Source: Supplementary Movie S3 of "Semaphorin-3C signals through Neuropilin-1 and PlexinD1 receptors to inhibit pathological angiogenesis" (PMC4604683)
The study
The authors test how Semaphorin-3C (Sema3C), a secreted guidance protein, acts on blood vessel endothelial cells, using cultured human umbilical vein endothelial cells (HUVECs) and mouse retinas.

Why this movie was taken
It is one of a pair (S3 and S4) made to look at actin fibres in living HUVECs. The cells were transduced with an adenoviral vector for LifeAct-RFP, a red fluorescent peptide that binds F-actin, so brighter signal (shown here in greyscale) means more labelled F-actin or more of the probe; expression can differ between cells. The pair compares control-conditioned medium with Sema3C-conditioned medium from pericytes. The available text and the frames do not say which condition this file shows. Single panel, wide-field time-lapse, 20× magnification. The printed clock runs from 0 to 119 min over 120 frames, about 1 min per frame. Scale bar 20 µm.

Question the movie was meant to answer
How do the F-actin structures and the shape and attachment of the endothelial cells behave over about 2 h in this medium?

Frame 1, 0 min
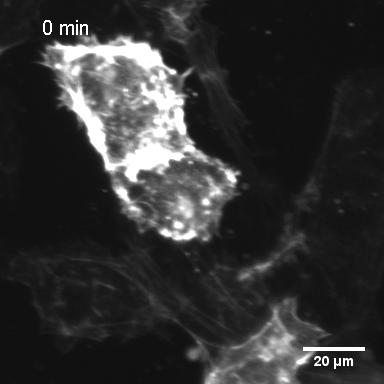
Endothelial cells line blood vessels and hold their shape by balancing actomyosin tension against integrin adhesions to the matrix and cadherin junctions with neighbours. Actin polymerisation at the edge drives spreading, while contractile bundles pull inward on those anchors. Secreted semaphorins are known to shift this balance in other systems, often by signalling through plexins and neuropilins to weaken integrin adhesion and dismantle actin fibres. The experiment asks whether Sema3C from pericytes does this to HUVECs; which medium these cells are in is not stated.

At the start the cells are attached and spread. The brightest pair, probably two cells meeting at a dense F-actin band, although one cell with a thick internal band is possible, has heavy actin bundles along its free margins, short spikes resembling filopodia or retraction fibres, and actin-rich clumps along one side. The thick borders suggest cortical tension, but these cells are saturated, probably partly through high LifeAct expression, so fine fibres inside them could be hidden. Dimmer neighbours contain long, parallel stress fibres, a sign of anchored cells under tension, and a moderately bright cell near the lower edge has concave, actin-lined borders drawn between pointed corners, as expected where tension pulls between adhesion sites. A single frame cannot show whether any edge is advancing or retracting.

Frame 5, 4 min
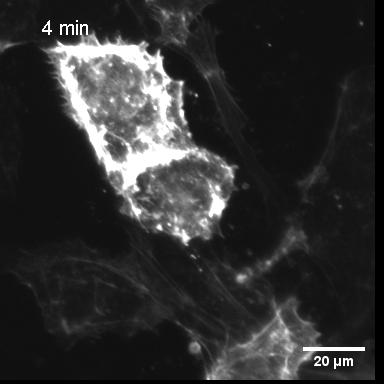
The bright endothelial pair is remodelling its cortical actin within minutes while keeping most of its footprint, so adhesion still largely holds against contraction. In the upper cell, the scattered clumps along the side facing the dim elongated neighbour draw into a more continuous cable set back from the edge. A thin, actin-rimmed strip remains outside the cable, and the slanted spike there gives way to a pointed corner, probably an anchored site with membrane pulled taut beside it. Myosin-driven bundling could do this, as could new filament assembly.

The band between the two halves becomes a smoother, continuous arc, which favours a cell–cell border without proving it. In the lower half, a small actin focus enlarges and ends up as an elongated patch at the margin, suggesting local assembly or clustering. Sharper focus after the first minute accounts for some of the new detail. The cell near the lower edge pulls in one pointed corner by a few micrometres, while dim neighbours keep their stress fibres.

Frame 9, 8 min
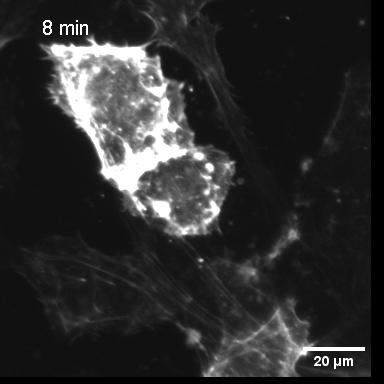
The upper bright cell now separates a contractile cable from a protruding edge on its free side, away from the dim elongated neighbour. The dense actin there shifts inward, while a thin, spiky sheet reaches roughly 3 µm beyond it, strongest in the last two minutes. This fits branched actin polymerisation pushing membrane over still-gripping adhesions. Farther along, the margin stays concave and its cable resolves into parallel fibres converging on a thickening actin wedge at the border, a probable tension anchor.

In the lower cell, a small focus swells from 5 to 7 min into a dense patch and then turns angular. Meanwhile, the earlier marginal patch gives way to separate foci on an inner arc, and the far edge draws in slightly and smooths. Local assembly, cortical contraction or membrane folding upward could explain this; saturation hides the amount of actin. The cell near the lower edge retracts a further few micrometres on one side, yet dim neighbours keep their stress fibres, so there is no general actin collapse.

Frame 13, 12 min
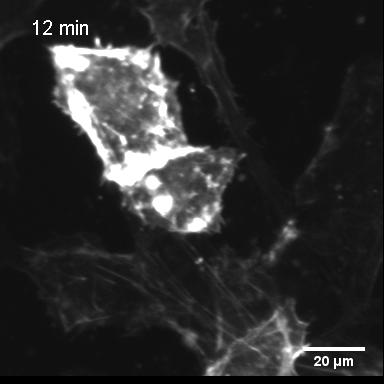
The bright endothelial pair shifts from probing outward to pulling inward, and the upper cell gives up much of its protrusion. Its spiky sheet on the free side shortens by about 2 µm, so that advance was transient. The thin strip facing the elongated neighbour also narrows, mostly after 10 min, as its outer corner withdraws. Actin gathers into a thick segment of the free-side cable and a dense patch at the far corner, probably through myosin-driven bundling as edge adhesions yield.

The lower cell instead draws one corner out by about 3 µm and becomes concave beneath it, consistent with local protrusion plus tension between anchors. Its large actin patch rounds up, and a lobe seen at 11 min becomes a second round focus by 12 min. Blebs, folded ruffles or compacted actin could all look like this in wide field. The shared band sharpens into a taper, while the dim neighbours keep their stress fibres, so the contraction remains local.

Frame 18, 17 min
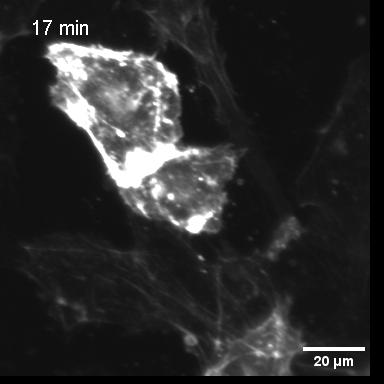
The endothelial pair redistributes tension: actin bundles come apart in some places while the cells keep pulling hard in others. Facing the elongated neighbour, the upper cell's internal cable thins from 14 min into a beaded line, while its outer strip bulges about 3 µm outward and gains a dense margin. Local cable disassembly or reduced myosin tension, with new assembly at the edge, would explain this, and the strip's earlier narrowing was therefore temporary. The cell's outer corner next to that bulge lets go, and the adjoining border draws in by 3–4 µm. On the free side, the corner by the shared band also withdraws about 4 µm, leaving a taut, concave border that suggests adhesion slipping under contraction.

In the lower cell, the round foci join around 14 min and then break into small spots, so they were not stable actin aggregates; folding ruffles or retracting blebs fit better. The cell near the lower edge loses its sharp bundles to scattered puncta, and the dim neighbours' stress fibres become harder to see. Both may signal wider actin loosening, but a focus change could contribute.

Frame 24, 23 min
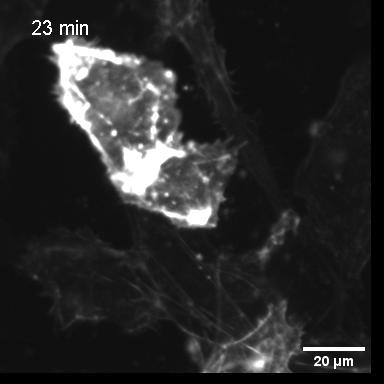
The upper endothelial cell concentrates actin along its free side while dismantling bundles elsewhere. Its thin sheet draws in by about 2 µm, mostly after 20 min, and the separate clumps merge into a nearly continuous dense margin fringed with short spikes, probably retraction fibres still attached to the matrix. A straight internal bundle running from this side fragments into spots, consistent with severing or lost tension. Facing the elongated neighbour, the dense margin breaks into foci, yet the thin internal cable persists; its changing beading tracks focus too closely to interpret.

The shared band thickens into an irregular mass, suggesting compaction or folding as well as assembly. In the lower cell, scattered spots fade while actin lines a straighter lower border, as expected for cortical tension between anchors.

The cell near the lower edge regains a sharp, concave arc, and the neighbours' fibres remain visible, weakening my earlier suggestion of wider actin loosening.

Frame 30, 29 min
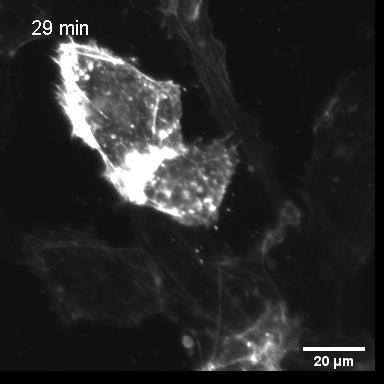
The upper endothelial cell pushes out again on its free side while tightening actin cables on the side facing the elongated neighbour. From about 27 min a spiky, actin-rich edge advances up to roughly 4 µm beyond the dense margin, so some spikes I called retraction fibres may instead be filopodia. Opposite, the irregular clumped margin gives way to a thin cable along a concave border drawn in by about 4 µm, as expected for myosin tension between anchored corners. The beaded internal cable loses its side branches and becomes a straight fibre by 26 min, ending near a dense focus, probably through bundling or tension.

The lower cell's dense corner patch breaks up after 25 min, and round spots spread across the cell, possibly blebs, small ruffles or actin puncta; focus may add to their blur. The cell near the lower edge again trades its sharp arc for scattered foci. A ruffle-like actin strip at the border between the dim cells, present from the start but now shorter, persists beside the elongated cell's lower end. That cell keeps its stress fibres, so remodelling remains uneven rather than a general collapse.

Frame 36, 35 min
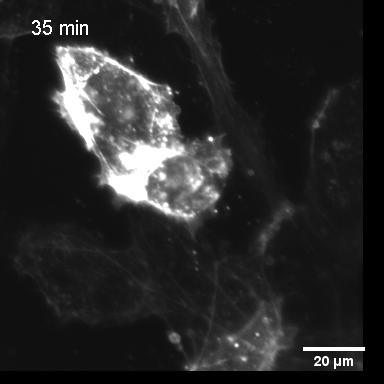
The bright endothelial pair is trading internal fibres for tension at its borders, and the lower cell keeps drawing in. In the upper cell, the straight fibre facing the elongated neighbour fades by about 33 min into scattered clumps, so that bundle was short-lived, probably severed or relieved of tension. Along the adjoining border, two parallel cables give way to one taut line ending in a sharp corner, as myosin-driven bundling would produce. The dense free-side actin shrinks to its middle stretch, exposing separate fibres near that corner.

The lower cell's far margin, already several micrometres inside its starting position, gives up its angular corner by another 2–3 µm and becomes rounder, leaving a tapered strand below, probably a retraction fibre. Continued slow withdrawal of this kind fits adhesions yielding at the edge while the cell body stays attached. A curved actin rim now outlines its centre, beside a small ring-like lobe; cell rounding, a bleb or a folded ruffle are possible, though sharper focus at 35 min helps reveal them. The shared band splits open on its free side, suggesting local loosening. The elongated neighbour keeps its stress fibres.

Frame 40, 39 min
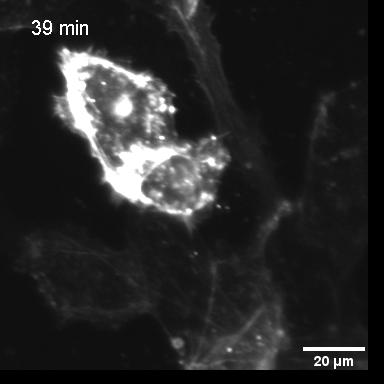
The upper endothelial cell gathers actin into a thicker contractile rim and also builds a new accumulation deep in its interior. A central focus, barely visible at 35 min, brightens by 36 min and grows to roughly 5 µm by 39 min. It persists when focus sharpens, so blur alone cannot explain it; a dorsal ruffle, bleb or locally assembled actin are all possible.

At the upper corner, a row of foci merges with the free-side bundles into one dense margin, leaving a thin spiky flap outside it. The taut cable facing the elongated neighbour thickens and fragments toward the shared band, where the border turns spiky and beaded, consistent with compaction and retraction.

The shared band's free-side split closes, so that loosening was temporary, while a small gap leaves a thin arc around the lower cell's centre. That cell draws in by 1–2 µm but keeps its tapered strand, so some attachment probably remains. The elongated neighbour holds its fibres.

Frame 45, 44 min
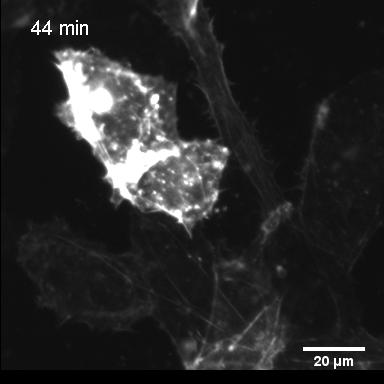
The upper endothelial cell polarises its actin, drawing the central mass toward its contractile free side while clearing dense actin from the opposite edge. The mass swells from about 5 to 8 µm and moves roughly 7 µm, fastest after 41 min, until it meets the dense free-side margin. This outward path fits poorly with a ruffle carried inward by retrograde flow; probably cortical flow toward a region of higher tension drags a dorsal actin mass or bleb, although saturation and defocus may exaggerate its size.

Facing the elongated neighbour, the taut cable breaks into beads and the dense actin withdraws inward, leaving a thin, smooth-edged sheet about 3 µm wide. The outer edge itself shifts by less than 2 µm, so the cell mainly rearranges its cortex behind an edge that still holds. Local loss of tension with intact adhesion would explain this better than active spreading.

The lower cell regains angular corners and stretches an actin line toward its sharpened tapered strand, weakening my suggestion of progressive rounding. The shared band closes its gap and becomes a solid but smaller wedge. Neighbours' fibres look clearer, largely through better focus, and show no general collapse.

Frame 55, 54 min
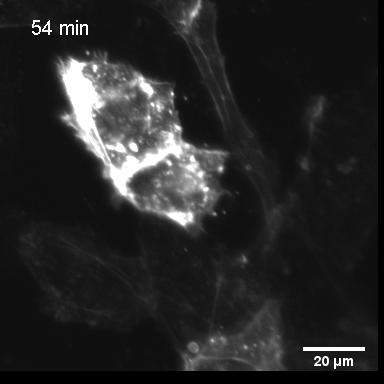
The upper endothelial cell absorbs its mobile actin mass into the contractile free side while loosening actin beside the lower cell. The mass merges with the dense margin by 46 min and its bulge flattens by about 51 min, which supports cortical transport and compaction there. Parallel bundles extending from that margin then stand out, as expected under tension. The thick wedge at the shared border shrinks steadily across the interval to a narrower band, leaving separate foci in the upper cell; local disassembly or unfolding would both fit.

Both cells also give up some edge. The upper end recedes about 2 µm behind short spikes, probably retraction fibres, and the lower cell loses its tapered strand, leaving a blunt, actin-dense patch. Its side facing the elongated neighbour turns ragged and concave beneath a persistent corner, so detachment is partial.

The elongated neighbour keeps its long fibres. The dim cell beneath the lower cell, in contrast, shows fewer and fainter parallel fibres at 51 min than at 46 min at similar focus, as expected if some stress fibres come apart. The cell near the lower edge exchanges straight bundles for puncta and an arc, although defocus may hide fibres.

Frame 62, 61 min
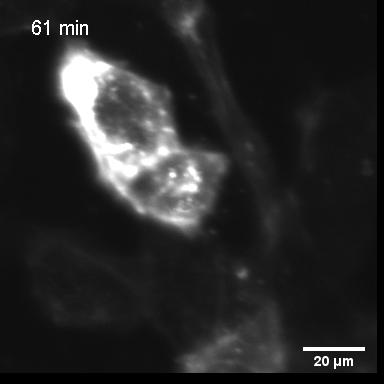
The bright pair dismantles the actin band at its shared border and gathers actin at opposite sites. The band stays thick until 57 min, then thins, and by 60 min only foci and fragments remain across its middle and the end facing the elongated neighbour. Severing or lost myosin tension would fit. The whole field is softly focused by now, but separate foci still resolve where a continuous band had been. No gap opens, so the cells have not visibly separated; a disassembling internal band in one cell also remains possible.

The upper cell's free-side actin retreats from the shared border and swells into a rounded mass at the upper corner after 58 min, probably through cortical flow and contraction, though saturation and blur enlarge it. The tip there advances about 3 µm, while the spiky flap farther down the free side pulls in by 4–5 µm, so the cell shifts its grip toward its tip. In the lower cell, scattered foci cluster into a central mass as its dense end patch thins to a rim, and the ragged side smooths, suggesting partial re-spreading. The neighbours' fibres fade mostly with focus.

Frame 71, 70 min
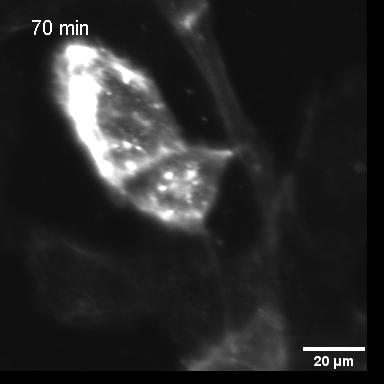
The endothelial pair rebuilds its shared border, and the lower cell pulls on a new apparent link to the elongated neighbour. The fragmented band fills back into a continuous line by about 67 min, then thins to a fine, nearly straight line by 70 min. Its earlier breakup was therefore temporary, and this repair favours a cell–cell junction under tension over an internal band.

From 65 min a thin process bridges the lower cell's corner and the neighbour. By 70 min that corner is a sharp, actin-rich point above a concave margin, as expected for contraction between anchors. A young cadherin contact is possible, but wide-field overlap cannot prove it. Inside this cell, the central mass separates into round foci.

The upper cell's corner mass spreads down the free side and splits from the tip patch by 68 min, so its rounding was reversible. A thin fringe is exposed outside it, and the free side begins to re-spread by 2–3 µm. Opposite, a dense cable gathers from 66 min as the border smooths, probably through bundling or new assembly. The elongated neighbour's tapered lower end also lengthens past the lower cell, probably by migrating along the border between dim cells.

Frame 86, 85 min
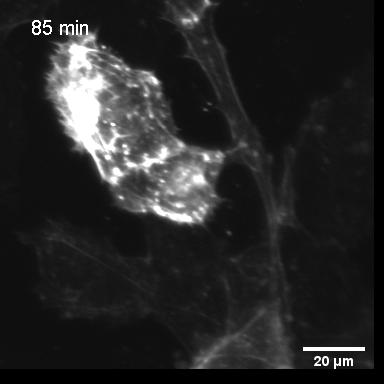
The upper endothelial cell spreads outward on its free side while its dense actin contracts into a shorter mass near the middle of that side. Its spiky sheet advances roughly 2 µm, as branched assembly and filopodia would produce, and the mass withdraws from the shared border, leaving one taut marginal bundle. Opposite, the thick cable disperses after 75 min; finer parallel fibres are clear by 80 min, although sharper focus then helps reveal them. A transverse bundle appears by 76 min and is gone by 85 min, too brief for a mature stress fibre.

The shared border turns from a smooth line into jagged, beaded actin from 78 min, probably as tension becomes uneven along the junction; no gap opens. The lower cell's pointed corner blunts after 82 min, yet a thin strand still reaches the elongated neighbour. Its lower end draws in about 3 µm behind a newly dense rim, consistent with cortical contraction.

The elongated neighbour keeps dense fibres and stretches a tapered process to the cell near the lower edge by about 77 min, some 20 µm beyond its earlier end. The dim cell beneath the pair regains focus with only faint remnants of its original long fibres, so real stress-fibre loss is likely there, beyond dimming of the probe.

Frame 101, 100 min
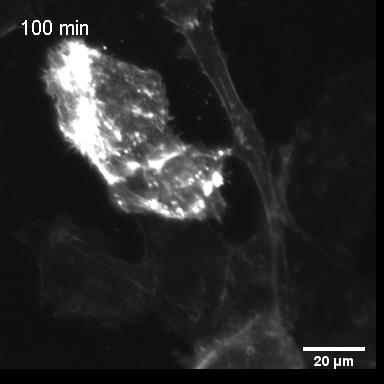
The upper endothelial cell concentrates actin along its whole free side while losing the finer fibres elsewhere. Its compact mass spreads into a thick band by about 92 min, reversing the earlier shortening. Defocus exaggerates the band's width until about 95 min, but it remains at 100 min in sharp focus. The parallel fibres on the side facing the elongated neighbour give way to short streaks and puncta, probably through severing or lost tension. The upper end recedes by 2–4 µm, while a spiky sheet persists along the free side.

The jagged shared border consolidates into a smooth wedge tapering toward the elongated neighbour, as bundling at a tensed junction would produce. In the lower cell, foci on that side gather from 88 min into one dense mass at the margin, and a second mass brightens beside it only by 99 min, consistent with local actin assembly or cortical folding. Its lower rim breaks into clumps and a small spiky flap protrudes nearby, suggesting contraction shifting alongside new protrusion. The strand to the neighbour is no longer distinct; only a beaded tip approaches it, so that link may have released.

The elongated neighbour holds strong parallel fibres, and the farthest dim cell keeps one pair. The dim cell between them shows only short remnants in sharp focus, so stress-fibre loss is selective.

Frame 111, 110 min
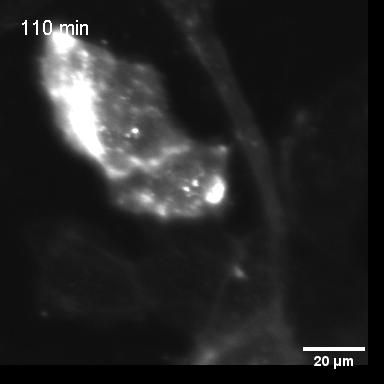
The upper endothelial cell splits its free-side actin band into two masses and relaxes the stretch nearest the lower cell. From about 103 min the band thins near the tip, leaving a dense lower block and, by 110 min, a separate cap at the tip, which appears to advance, although defocus prevents a reliable distance. Cortical flow or local contraction and re-extension could produce this, though blur enlarges both masses. The taut marginal bundle dims toward the shared border, whose solid wedge disperses by 103–105 min into a thinner, scalloped line. This loss begins before the worst blur, so local disassembly or reduced tension is likely; no gap opens.

In the lower cell, the two dense masses coalesce into one at the margin facing the elongated neighbour, while the spiky flap below withdraws, consistent with compaction as adhesions yield. The corner still points at that neighbour, with no clear strand.

A focus appears near the dim cells by 102 min and persists, perhaps a small actin-rich ruffle or bleb. The neighbours' further fading in this interval is largely defocus, so it adds no evidence of stress-fibre loss.

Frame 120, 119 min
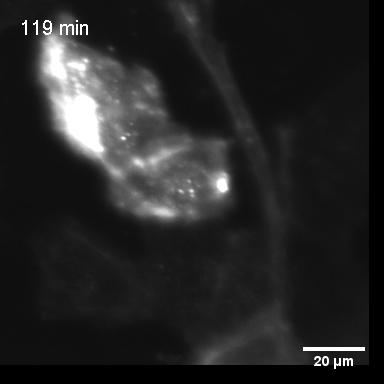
The upper endothelial cell compacts its free-side actin into a shorter, broader block by 113–114 min, then rebuilds actin between this block and the tip. From about 116 min the tip cap spreads down the margin and nearby foci gather into a streak, probably through cortical flow and new assembly. The side facing the elongated neighbour develops a notch between rounded lobes, suggesting uneven tension or adhesion. The shared border straightens in its middle and fades toward the free side, yet no gap opens.

In the lower cell, the dense mass shrinks to roughly 4 × 6 µm while staying at the margin, as disassembly or unfolding would produce. The lower rim gathers clumps into a smoother arc and rounds outward.

The focus near the dim cells breaks up from 114 min and is gone by 118 min, favouring a transient ruffle or bleb. Over the two hours the bright pair lost about a quarter of its footprint in the first 45 min, then partly re-spread on its free side without rounding up or detaching. The elongated neighbour kept its fibres while the dim cell beneath the pair lost most of its own; this alone cannot identify the medium.

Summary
Endothelial cells hold their shape by balancing actin assembly at the edge and myosin contraction against adhesions to matrix and neighbours. LifeAct reports the actin; myosin and adhesions are inferred. The bright pair begins broad, with actin along most borders (0 min). Over the first 45 min its footprint falls by about a quarter (roughly 2,450 to 1,850 µm²), as the upper cell's border near the elongated neighbour and the lower cell's far margin draw in by several micrometres. By 39 min the upper cell tapers, with a thick free-side rim. A central actin mass then joins that rim (39–46 min). The band shared with the lower cell breaks up around 60 min and re-forms as a thin line by 70 min. From about 60 min the upper cell re-spreads on its free side but not opposite, so by 100 min it lies about 6 µm farther that way and the pair has regained around a third of the lost area. The elongated neighbour sends a tapered process past the pair, about 20 µm longer by 77 min than at 54 min.

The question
The movie answers this partly. F-actin reorganises within minutes; edges retract locally, yet the pair neither rounds up nor detaches. Stress fibres change differently between neighbours. In sharp frames at 85–100 min the elongated cell's fibres are as strong as before or stronger, whereas the dim cell beneath the pair has lost most of the long parallel fibres it showed until about 46 min. Bleaching may contribute to dimming, but fibre contrast there also falls relative to the cell's own brightness. Defocus prevents judgement after about 105 min. Saturation hides actin amounts in the bright pair, and adhesions are unlabelled. In the companion movie S4, a well-spread cell rounds up within about 6 min (83–89 min) and stays round, while others contract. Sema3C is reported to rearrange actin, break adherens junctions and impair focal adhesions in HUVECs (PMC8093976), so the milder behaviour here would fit the control medium. The files do not label the conditions, and each shows only a few cells.

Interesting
First, the upper cell's actin becomes biased toward its free side by 39 min and stays so, and the cell later shifts in that direction. Contact with neighbours may polarise it, as in contact inhibition of locomotion. The bias and the shift are clear; the cause is a guess. A RhoA biosensor with myosin imaging, with and without VE-cadherin blockade, would test it.

Second, the shared actin band fragments and re-forms within about 10 min (57–67 min) without a visible gap. Junctions may survive brief loss of their actin support. I am fairly sure of the actin change, despite soft focus, but less sure that this is a junction. VE-cadherin labelling with confocal imaging would settle it.

Third, an actin mass travels about 7 µm outward in about 5 min (39–44 min) and merges with the rim. Cortical flow toward higher tension could carry it, though a bleb or dorsal ruffle is possible. Confidence is moderate. Tracking a membrane marker and LifeAct in three dimensions, with local myosin inhibition, would distinguish these.

